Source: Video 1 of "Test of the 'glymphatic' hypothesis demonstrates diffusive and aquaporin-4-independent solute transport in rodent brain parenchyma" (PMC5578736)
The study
The authors test how solutes move through the brain's extracellular space, by diffusion or by convective flow, using fluorescent tracers injected into rodent brain. One part asks whether heartbeat and breathing pulsations contribute to movement within the brain tissue (parenchyma).

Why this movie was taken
It is the baseline recording, before cardiorespiratory arrest was induced, in a series filmed before and after arrest. A ketamine/xylazine-anaesthetised mouse (genotype not stated for this movie) had 150 kDa FITC-dextran injected into the cortex and was imaged by two-photon microscopy through a cranial window, 60-80 µm below the surface. Single greyscale panel: brightness reports dextran fluorescence. A circular spot, 10 µm in diameter, is bleached by the laser, aiming at about 30% loss; a dark arrow added by the authors indicates the bleached region. The methods give a field of 100 × 100 µm, probably the whole frame. Frame interval is not stated, there is no clock or scale bar, and many frames in the file are repeats.

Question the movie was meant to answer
With heartbeat and breathing intact, what happens to dextran fluorescence in the bleached spot over time?

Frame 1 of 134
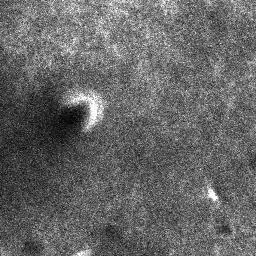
The cortex here is neuropil: packed neuronal and glial processes separated by extracellular clefts only tens of nanometres wide, known from other work to make up about a fifth of tissue volume. The injected 150 kDa dextran is too large to cross intact membranes, so it mainly reports this extracellular compartment. The clefts are far below optical resolution, so the tracer merges into a grainy haze through the tissue, and the small dim patches are probably cell bodies or capillaries that exclude it.

The bright crescent curving around a dark, roughly 10 µm core is most likely tracer in the space along a penetrating vessel, with the unlabelled lumen inside. The wider dimness beside it could be shadowing by an overlying vessel or uneven tracer loading. The compact bright body elsewhere may be tracer along another vessel or taken up by a cell.

Bleaching will destroy fluorescence without removing dextran, so recovery requires intact molecules to move in from neighbouring clefts. Diffusion should refill the spot from all sides, whereas bulk flow should also displace it. Heartbeat and breathing are intact, but one frame cannot show their effect. No distinct bleached disc or arrow is evident in the neuropil, so this appears to be the pre-bleach state.

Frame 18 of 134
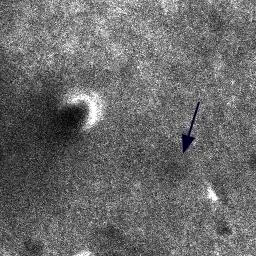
The laser has now bleached part of the dextran in a patch of open neuropil, between the vessel with its bright crescent and the compact bright body. The tissue shows no such patch up to frame 12; by frame 15 a dim, soft-edged disc about 10 µm across lies at the arrow tip. It is only modestly darker than its surroundings, as expected when most dextran molecules there stay fluorescent.

By frame 18 the disc looks fainter and its border less distinct, so intact dextran has probably begun to exchange with bleached dextran through the surrounding clefts, though the noise makes this tentative. From dextran diffusion rates measured in other brain work, a spot this small should refill within seconds, so diffusion alone could suffice. The dim patch shows no clear shift to one side that would suggest bulk flow. The crescent and dark cell-sized patches hold their places, so tissue movement is unlikely to explain the fading.

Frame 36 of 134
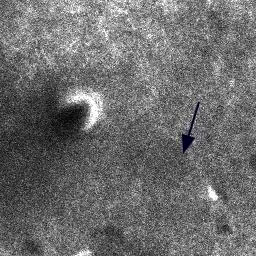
Intact dextran continues to replace bleached dextran in the spot, but by frame 36 only about half of the loss has been made good. The bleach took the spot to about 72% of its earlier brightness relative to the surrounding neuropil; it is near 75% at frame 18, 80% over 21-26 and 88% at 36. The disc becomes hard to see by eye because it grows shallower and softer while the tissue stays noisy. This supports the earlier tentative reading of recovery and shows that much of the dextran is mobile, although some FITC may have regained fluorescence without moving.

The dim patch also widens slightly, from about 8 to nearly 10 µm across at half its depth, while its centre stays put to within about 1 µm. Widening in place is what molecules wandering in and out through clefts on all sides would produce; bulk flow should carry the centre along, although a slow drift could be missed. The perivascular crescent keeps its shape, so its tracer shows no visible surge into the tissue. Any mixing by heartbeat or breathing cannot be separated from diffusion here; that needs the recording after arrest.

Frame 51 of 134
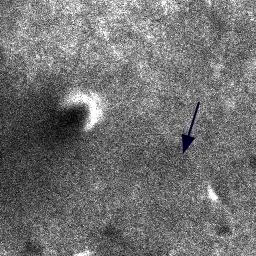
The dextran in the bleached neuropil is still exchanging, but more slowly: the spot rises only from about 88% to 90% of its earlier relative brightness between frames 36 and 51. The remaining dip is too shallow to see against the noise in single frames, yet it is clearly deeper than the unevenness of a few per cent in unbleached neuropil. Slowing is expected of diffusion, because each molecule that enters flattens the difference that drives net exchange, and bleached molecules must travel ever farther to be diluted. A bound or trapped fraction is therefore not needed to explain it, but is not excluded.

The dip stays broad and close to its original centre, and no displaced dim patch emerges elsewhere to suggest bulk flow. The tissue as a whole brightens by a few per cent, which is not recovery of the spot, since the spot is judged against its surroundings. The perivascular crescent varies slightly in thickness and outline between frames. Vessel or breathing motion could contribute, but so could noise, and its tracer shows no lasting spread into the tissue.

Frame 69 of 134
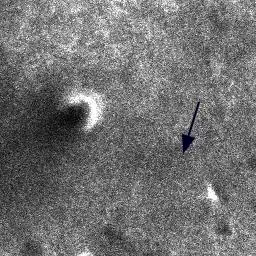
The dextran around the bleach spot keeps mixing slowly: from frame 51 to 69 the spot creeps from about 90% to 91% of its earlier relative brightness. The neuropil below the arrow tip looks level with its surroundings by eye, but a broad dip of nearly a tenth remains. This is the shallow tail of the recovery, when the bleached molecules have spread into a wider region and little brightness difference is left to drive net exchange. The dip remains near the original site, without a displaced trail.

The tissue as a whole keeps its brightness over this interval, so neither clearance of tracer nor bleaching by the imaging itself is noticeable. The broad difference between brighter and dimmer neuropil persists too. If it reflects real tracer loading rather than shadowing, that fits diffusion: mixing time rises with the square of distance, so a gradient spanning tens of micrometres should far outlast a 10 µm spot.

The perivascular crescent changes outline slightly, around frame 60 for example, but returns, so no lasting movement of its tracer into the tissue is evident.

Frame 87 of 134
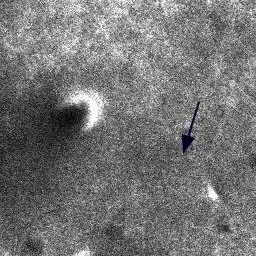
The dextran in the bleached neuropil completes most of its remaining recovery: from frame 69 to 87 the spot climbs from about 91% to roughly 96% of its earlier relative brightness. The step is spread over several noisy frames and the dip is now close to the unevenness of unbleached neuropil, so the exact end of recovery cannot be placed. No displaced dim patch appears, as expected if bleached dextran is diluting outward in all directions.

The perivascular crescent also stays much brighter than the neuropil beside it. This need not mean a lasting concentration difference: an open fluid space holds more dextran per volume than neuropil, where the clefts take up only about a fifth, so the two could differ in brightness even at equilibrium. Dextran held by the vessel wall or nearby cells is another possibility.

The small dark patches remain dim relative to the tissue, with no sign of tracer entering them, as expected for cells or capillaries that exclude dextran. Slight outline changes come and go, perhaps from tissue motion, and reveal no directed transport.

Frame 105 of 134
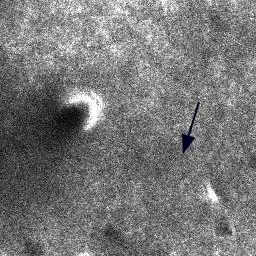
The dextran around the bleach spot has now nearly levelled off: from frame 87 to 105 it stays near 96% of its earlier relative brightness, with no further trend above the noise. Exchange presumably continues, but with so little bleached-to-intact contrast left it is almost invisible. The last few per cent could be a small immobile fraction, bleached dextran not yet diluted, or ordinary unevenness.

The tissue jitters by about a third of a micrometre between successive images, and the vessel and distant neuropil shift largely together, mostly along one axis. Heartbeat or breathing probably drives this, although the unknown timing prevents a match to either rhythm. The dark, tracer-excluding patch beside the compact bright body also varies: it looks broader around frames 90-105 than at 87, but back and forth. Motion through the thin optical section could cut it at different levels, while cell swelling would be expected to develop more steadily; noise is also a possibility. Tissue that moves together with its extracellular fluid need not push fluid through the clefts, so this motion is not evidence of convective transport. The perivascular crescent again keeps its tracer without lasting spread.

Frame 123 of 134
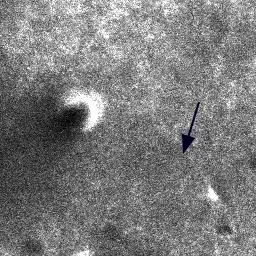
The dextran in the bleached neuropil holds near its plateau from frame 105 to 123, at about 95-99% of its earlier relative brightness, with no disc returning and no displaced dim patch. The baseline answer is now clear: with heartbeat and breathing intact, the spot refills quickly at first, then ever more slowly, and levels off close to complete recovery around frame 87. Whether those pulsations speed the refilling can be judged only against the recording after arrest.

The tissue as a whole is now about a fifth brighter than before the bleach. The rise is nearly the same in bright and dim neuropil, so tracer spreading from the vessel does not explain it; a change in illumination, focus or detection is more likely.

The perivascular crescent looks thicker at frames 111 and 123 than at 105, but it is thinner again at 117 and 120, so this is not progressive filling of the perivascular space. Its apparent thickness partly follows the brightness of the whole field from image to image. Small tissue shifts or a slight change in vessel calibre could add to this. The tracer-excluding patch beside the compact bright body shows no lasting change, and no tracer visibly spreads into the neuropil.

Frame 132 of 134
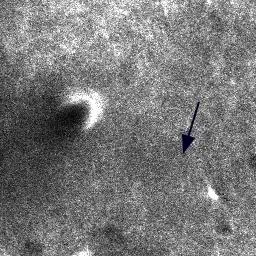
The dextran in the bleached neuropil holds its plateau from frame 123 to 132: the spot stays a few per cent below its earlier relative brightness, within reach of ordinary tissue unevenness, with no returning disc and no displaced dim patch. The refilling of the spot remains the only clear tracer exchange in this baseline recording.

The penetrating vessel's dark core looks somewhat broader at 126-132 than at 123, while the perivascular crescent is thinner at 132. A slight widening of the vessel could narrow the fluid space around it, but a tilted vessel cut at a different depth would look the same. The tissue as a whole is also a little dimmer than at 123, which by itself makes the crescent look thinner. The compact bright body looks slightly longer at 126 and 129, then short again at 132, a difference small enough to be noise or a slight tissue shift. The crescent's change is within its earlier back-and-forth variation, and no tracer visibly spreads from it into the neuropil, so it is not evidence of perivascular pumping.

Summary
Extracellular dextran moves through the narrow clefts between neuronal and glial processes, while cells and vessel lumens probably exclude it. Bleaching leaves dark dextran in place, so the spot brightens mainly as intact molecules exchange with bleached ones. Times are frame numbers only, because the interval is unknown; each image is repeated about three times, giving 45 distinct images.

The neuropil showed no bleached disc through frame 14. At 15 a soft-edged disc nearly 10 µm across lay at the arrow tip, at about 72% of its earlier brightness relative to the surrounding tissue. It recovered to about 75% at 18, 88% at 36, 90% at 51 and 91% at 69, and levelled off near 96% from about 87 to the end. The disc is lost to the eye by about 36, well before recovery is complete.

The dim patch grew shallower and slightly wider while its centre stayed within about 1-1.5 µm as long as it could be located, as diffusion from all sides would predict. The tracer crescent, probably perivascular, varied without lasting spread into the tissue. The whole field brightened nearly uniformly by almost a fifth, probably through illumination, focus or detection rather than tracer movement, and the difference between brighter and dimmer neuropil persisted.

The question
With heartbeat and breathing intact, dextran fluorescence in the spot drops by about 28%, recovers fast at first and then ever more slowly, and levels off a few per cent below its earlier relative level. About half the loss is regained by frame 36 and most by 87. Most of the dextran is therefore mobile; noise could hide or mimic a small immobile fraction.

The movie answers the question partly: it shows the course and approximate extent of recovery, but not its rate in seconds. Fading in place fits diffusion, although slow drift or pulsatile mixing could be missed. The companion recording immediately after arrest follows nearly the same course, with similar time constant (about 12 distinct images) and plateau, so pulsations had no obvious effect in this pair; that is one spot each, and it assumes equal frame intervals. The recording 4 minutes after arrest, in swollen brain, reaches only about 74% from a deeper initial loss (to about 58%). FITC regaining fluorescence without moving is therefore unlikely to explain most of the recovery here.

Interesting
1. Tracer borders only one side of the probable penetrating vessel throughout. Eccentric, asymmetrically labelled spaces have been reported around penetrating arteries (PMC6585017), but an overlying vessel may shadow the other side here. I am fairly sure the asymmetry is real in the image, but not of its cause. A depth stack with a second dye in the blood would help.

2. The tissue jitters by about a third of a micrometre between images, with the vessel and distant neuropil moving largely together; in the post-arrest recordings the jitter is several times smaller. Heartbeat or breathing thus probably moves the tissue, with good confidence, yet the spot refills at a similar rate with and without this motion. The changes in the crescent, compact body and dark patches do not consistently follow one another or this motion. Fast volume imaging with heartbeat and breathing recordings could show whether fluid moves relative to the tissue.

3. The compact bright body stays bright beside a tracer-excluding patch. It could be a perivascular macrophage, since such CD206-positive cells take up dextran infused into the brain (PMC11011895), or tracer beside a capillary; I have low confidence in either. Bleaching it would test mobility, and CD206 and vessel labelling its identity.

